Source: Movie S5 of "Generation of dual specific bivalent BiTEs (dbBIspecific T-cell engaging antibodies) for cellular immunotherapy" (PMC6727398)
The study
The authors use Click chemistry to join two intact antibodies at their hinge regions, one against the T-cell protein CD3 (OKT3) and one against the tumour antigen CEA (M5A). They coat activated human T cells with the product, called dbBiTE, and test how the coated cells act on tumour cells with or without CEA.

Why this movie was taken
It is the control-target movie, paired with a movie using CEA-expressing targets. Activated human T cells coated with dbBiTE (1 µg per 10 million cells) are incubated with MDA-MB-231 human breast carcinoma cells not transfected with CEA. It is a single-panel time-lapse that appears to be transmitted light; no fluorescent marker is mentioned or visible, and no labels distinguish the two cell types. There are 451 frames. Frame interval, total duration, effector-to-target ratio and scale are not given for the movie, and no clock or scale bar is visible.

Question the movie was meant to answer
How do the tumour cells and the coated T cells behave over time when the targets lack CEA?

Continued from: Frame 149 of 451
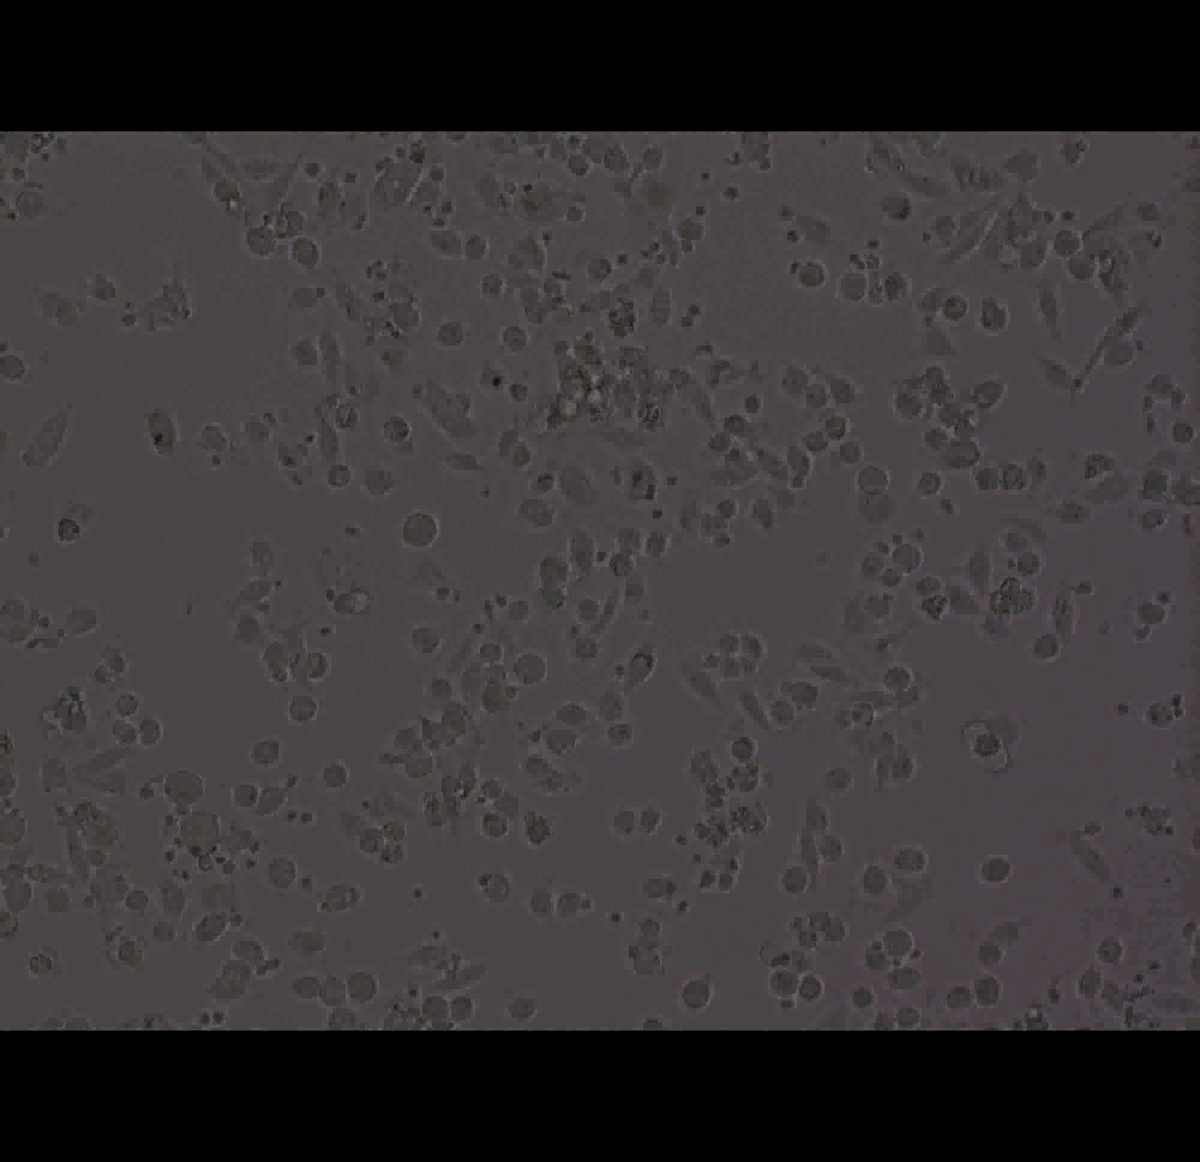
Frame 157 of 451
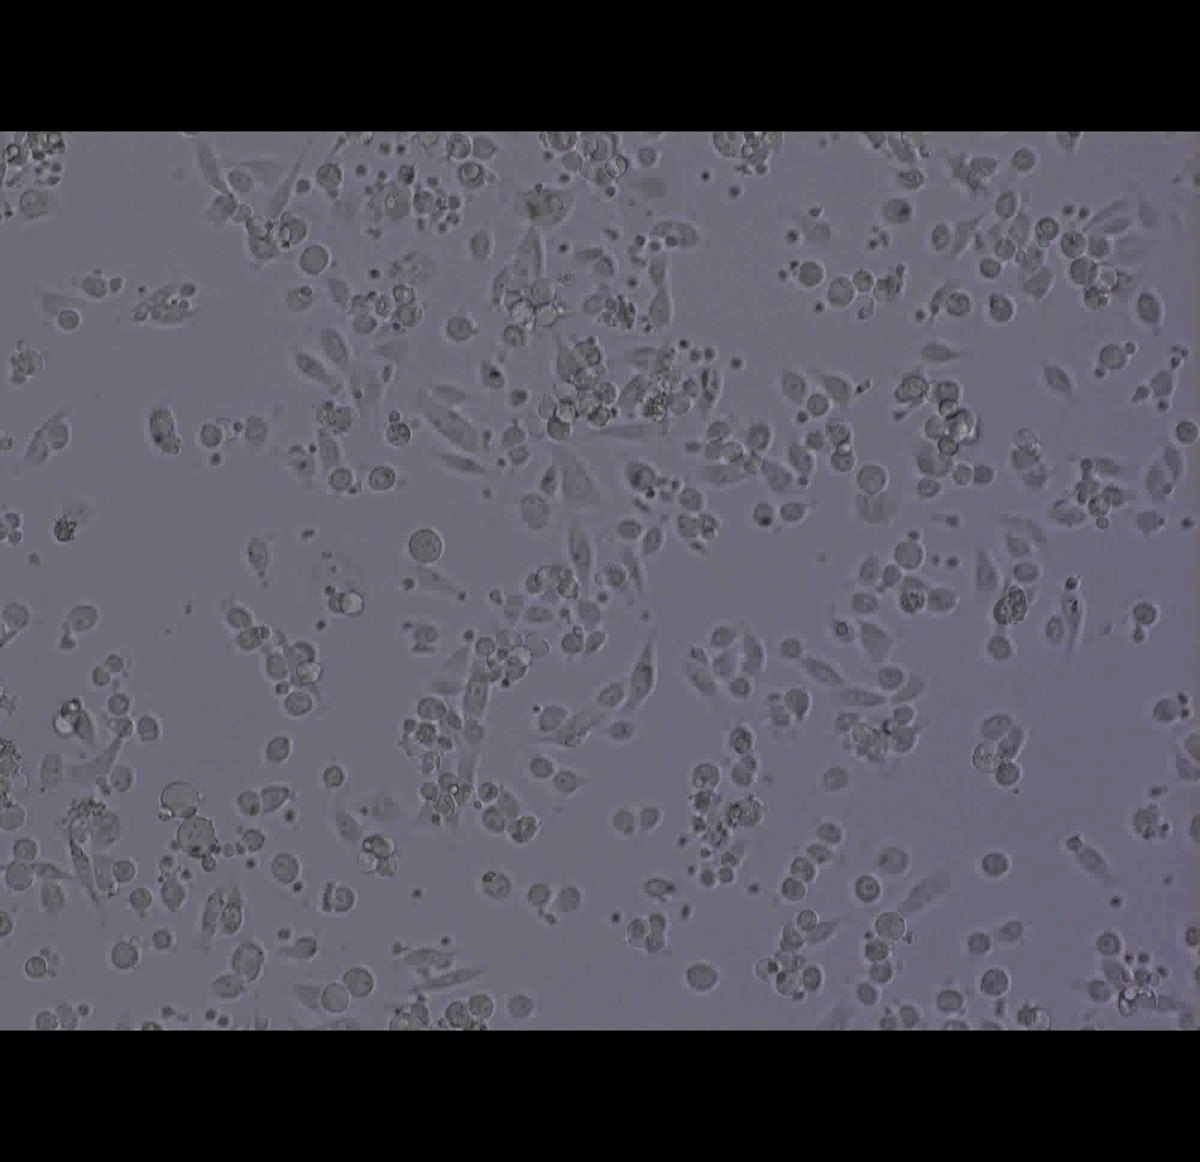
The co-culture still combines spreading tumour cells and shifting contacts with scattered injury, and no general loss of the CEA-negative targets. Beside the isolated round cell toward the lower right, the dark core and its two clear, swollen bodies quickly become three separate cells, making four touching bodies with the original round cell. That favours rounded cells that had been stacked over one another, or possibly one of the arrivals dividing, over lysis, although one bubbled member leaves injury possible.

The large, smooth cell left of centre remains single and round. Without division so far, prolonged mitotic arrest and swelling both remain open.

Long spindle cells with clear nuclei persist through the centre, so adhesion still works, though sharper imaging exaggerates their apparent gain. The first daughter pair also remains intact. In contrast, a cluster right of centre turns bubbly and the group above it gains a swollen, refractile body, probably from blebbing or stacked cells. The older granular clump persists, consistent with local injury whose cause these frames cannot assign to T cells.

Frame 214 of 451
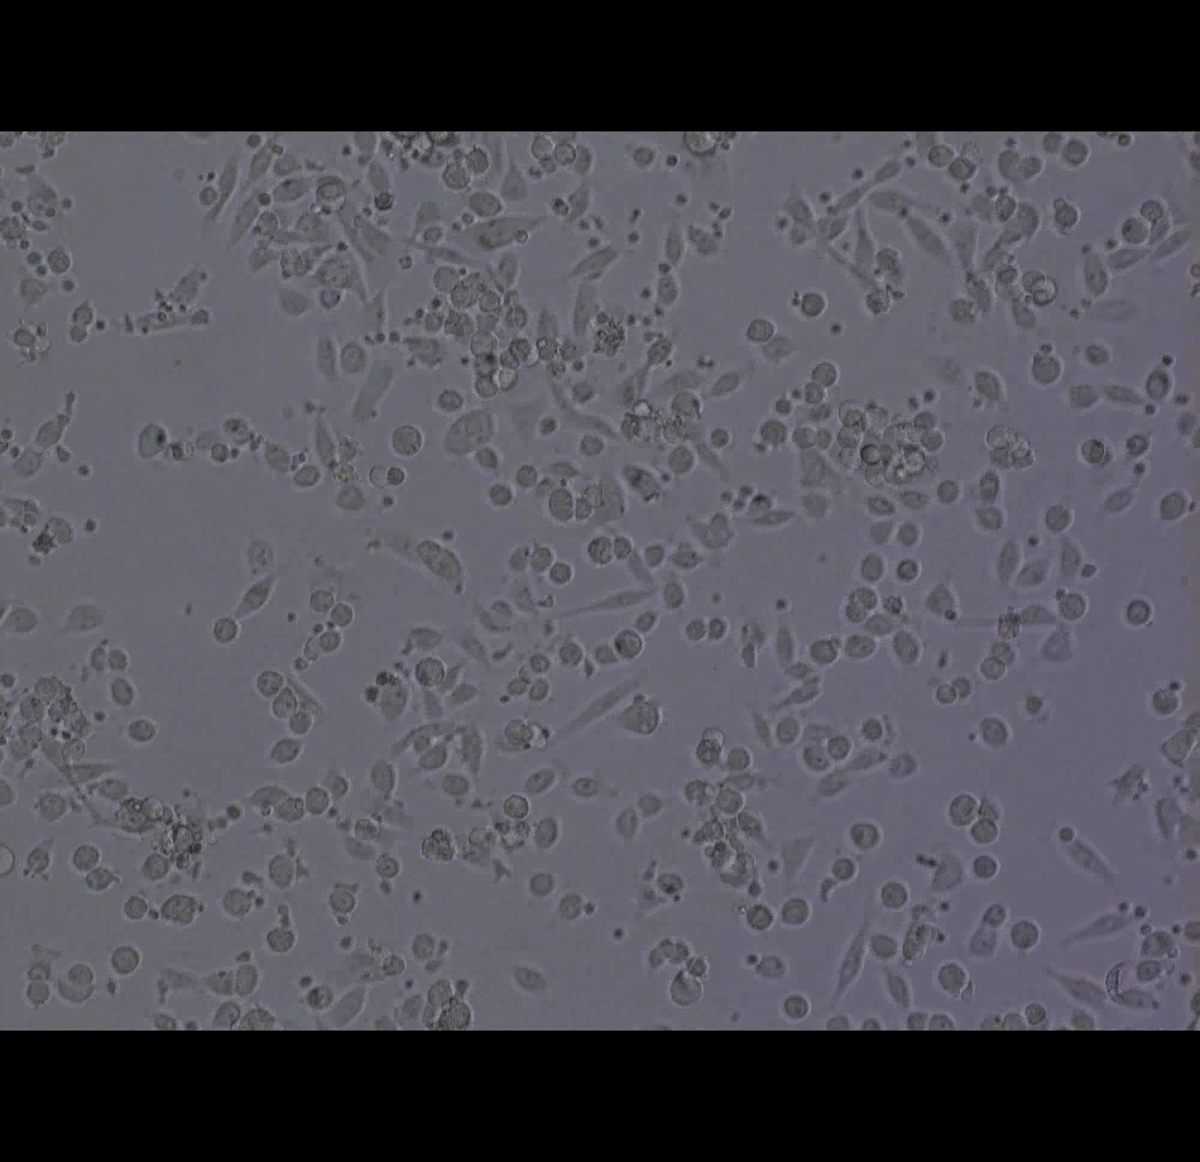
The CEA-negative tumour cells keep spreading and dividing, and one of them divides abnormally. The large, smooth cell left of centre stays round for a long time with a small dark body, probably a T cell, close by or touching it. It then abruptly blebs and splits into at least three bodies that round up as separate cells, so it was in a prolonged mitosis and not swelling. Two of the three soon seem to merge, leaving one larger and one smaller cell, which begin to flatten. A tripolar spindle followed by partly failed cytokinesis would explain this; MDA-MB-231 cells often carry extra centrosomes (PMC12121739), and tripolar division followed by cytokinesis failure has been filmed in MCF10A mammary cells (PMC13325660). Spindle cells are plentiful in the upper right and near the lower edge.

Round cells right of centre gradually gather into a compact cluster. Most are about as large as rounded tumour cells and more than twice as wide as the small motile bodies, so they are probably loosely attached tumour cells with some T cells among them; the cluster does not itself show killing.

At lower left, a swollen cell balloons beside a large cell that small bodies had long ringed, and both then give way to a coarse granular aggregate. This suggests local death, and CEA-independent killing after long contact is possible, but no general loss follows.

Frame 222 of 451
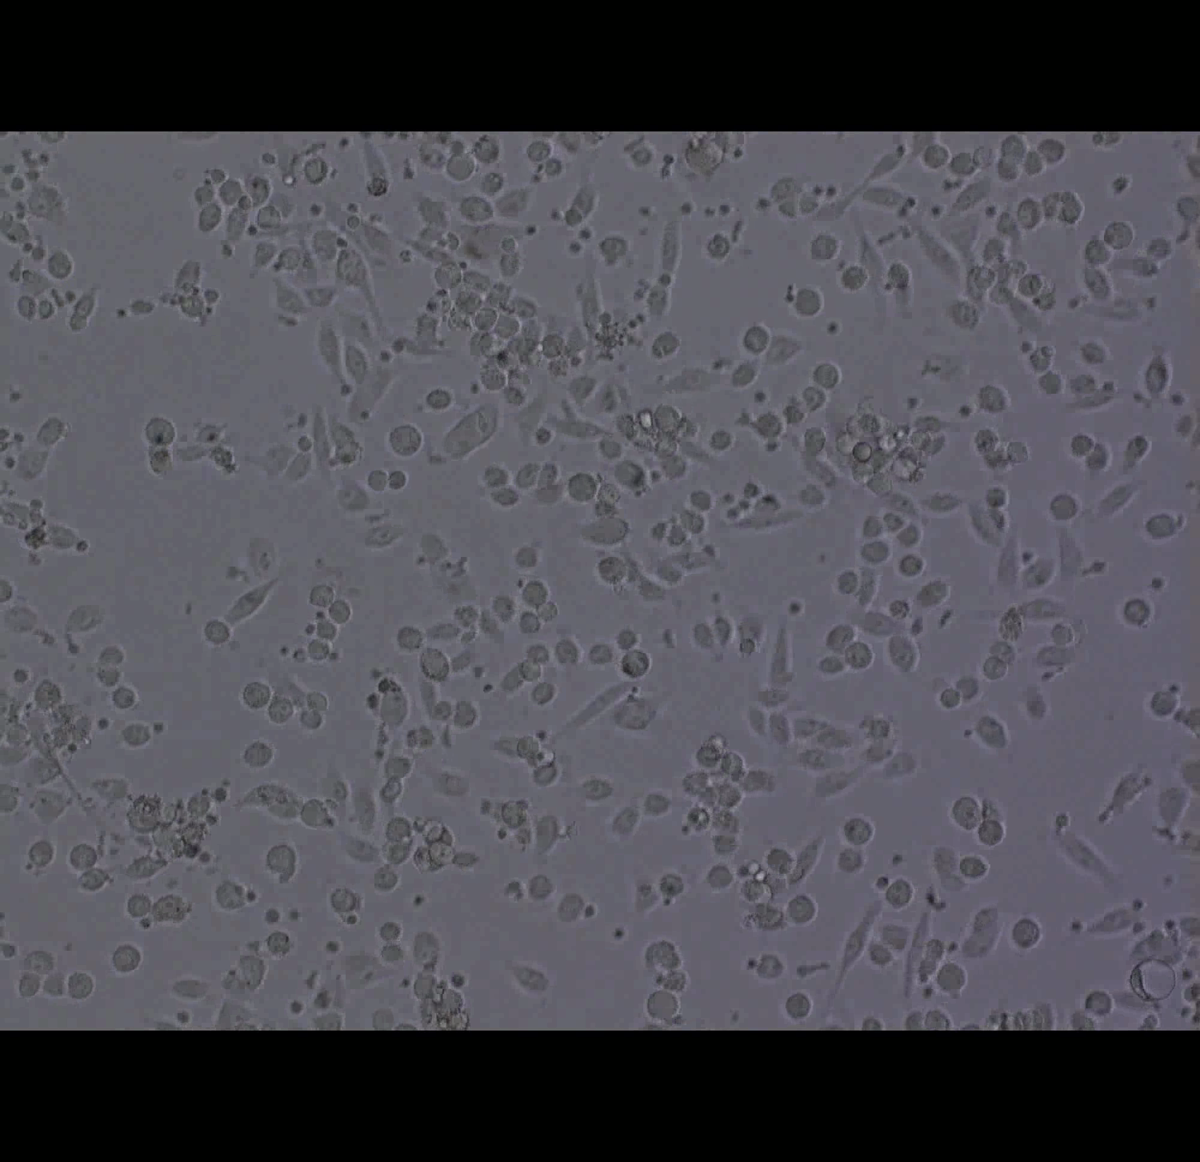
The tumour cells keep remodelling their shapes beside the armed T cells, with some local injury and no general loss. Near the centre, a long spindle cell holds its shape at first, then abruptly loses its drawn-out end, leaving shorter teardrop cells; release of rear adhesions and actomyosin contraction would explain this. Just above, a spread triangular cell draws in to an oval with a visible nucleus while small cells touch it. Below, a rounded, rough-edged cell gradually flattens into an oval, while a vertical spindle to its right lengthens; both probably reflect renewed substrate adhesion.

Left of centre, the unequal daughters of the abnormal division separate and flatten until the larger is thin and faint with a dark nucleus. Small dark bodies, probably crawling T cells, move between them. They spread as living cells do after mitosis, so the fading is thinning and not loss.

The compact cluster right of centre loosens and gains clear, swollen bodies, and a large clear vesicle rounds up at lower right. These suggest ballooning membranes, but do not identify T-cell killing as the cause.

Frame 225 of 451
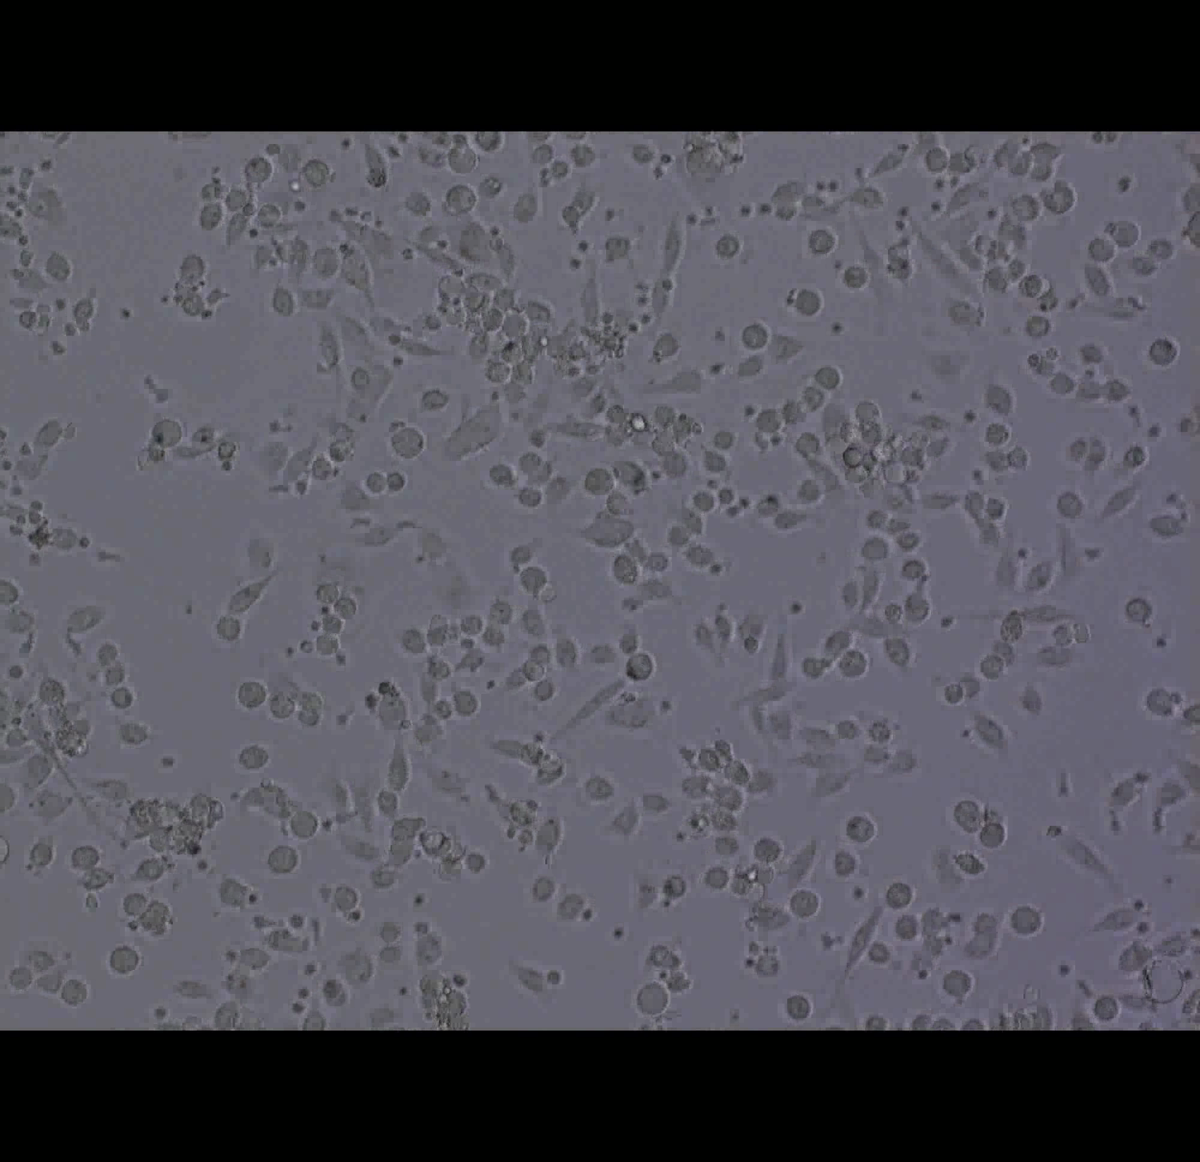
Small, motile cells, most likely armed T cells, are crossing open ground and probing tumour cells without setting off general loss. At upper left, one small irregular cell leaves its group and crawls steadily into bare substrate, changing outline as it goes. That fits amoeboid, actin-driven T-cell migration, so the T cells probably include elongated forms as well as round ones. At the right edge, similar small bodies shift and separate around a knobbly tumour cell, suggesting that attached cells made some of its roughness.

At lower right, a spindle cell stays extended with a small body at its tip throughout, as expected if contact builds no CEA bridge. Nearby, another tumour cell starts with small dark bodies at both ends; as they shift along its sides it shortens to an oval, and a neighbouring oval cell gains small bodies on its edge in the same way. Most of the lumpiness therefore comes from crawling T cells, with some contraction beneath them. Low-level CEA-independent injury remains possible, but neither cell has clearly died.

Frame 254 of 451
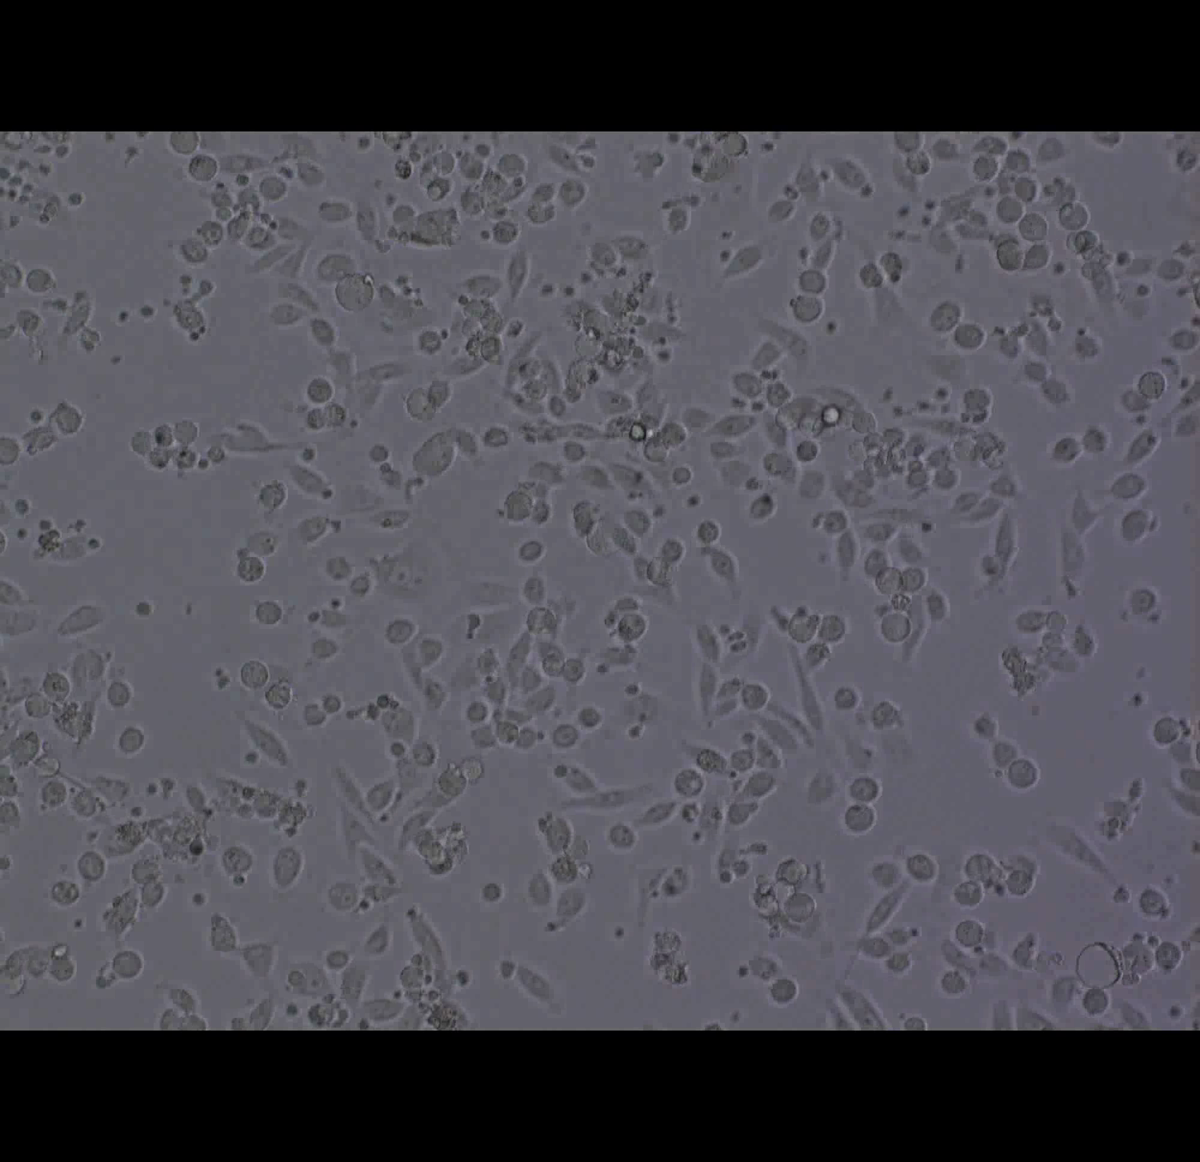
At least one probable tumour cell now shows convincing signs of lysis while its neighbours stay attached, so background death continues without general clearance of the CEA-negative targets. Near the centre, the oval cell that had just drawn in from a spread triangle becomes a large clear balloon within a few frames, with dark material at one side that may be its contents or a small cell pressed against it. The balloon persists for a while, then dims and loses its outline. Ion and water entry through a failing membrane, with the cortex detaching, would explain this. Small cells touched it before it ballooned, so CEA-independent T-cell killing is possible, but secondary necrosis could look the same.

The upper-central aggregate sheds many of its rounded cells, leaving a looser, granular remnant, probably dying cells and debris mixed with T cells. The cluster right of centre also spreads out, again favouring reversible adhesion.

At left, a spindle cell extends a long process to a small cell group, then shortens and stays attached. Many central cells remain spindle-shaped, so substrate adhesion and actin-driven spreading still work in most tumour cells.

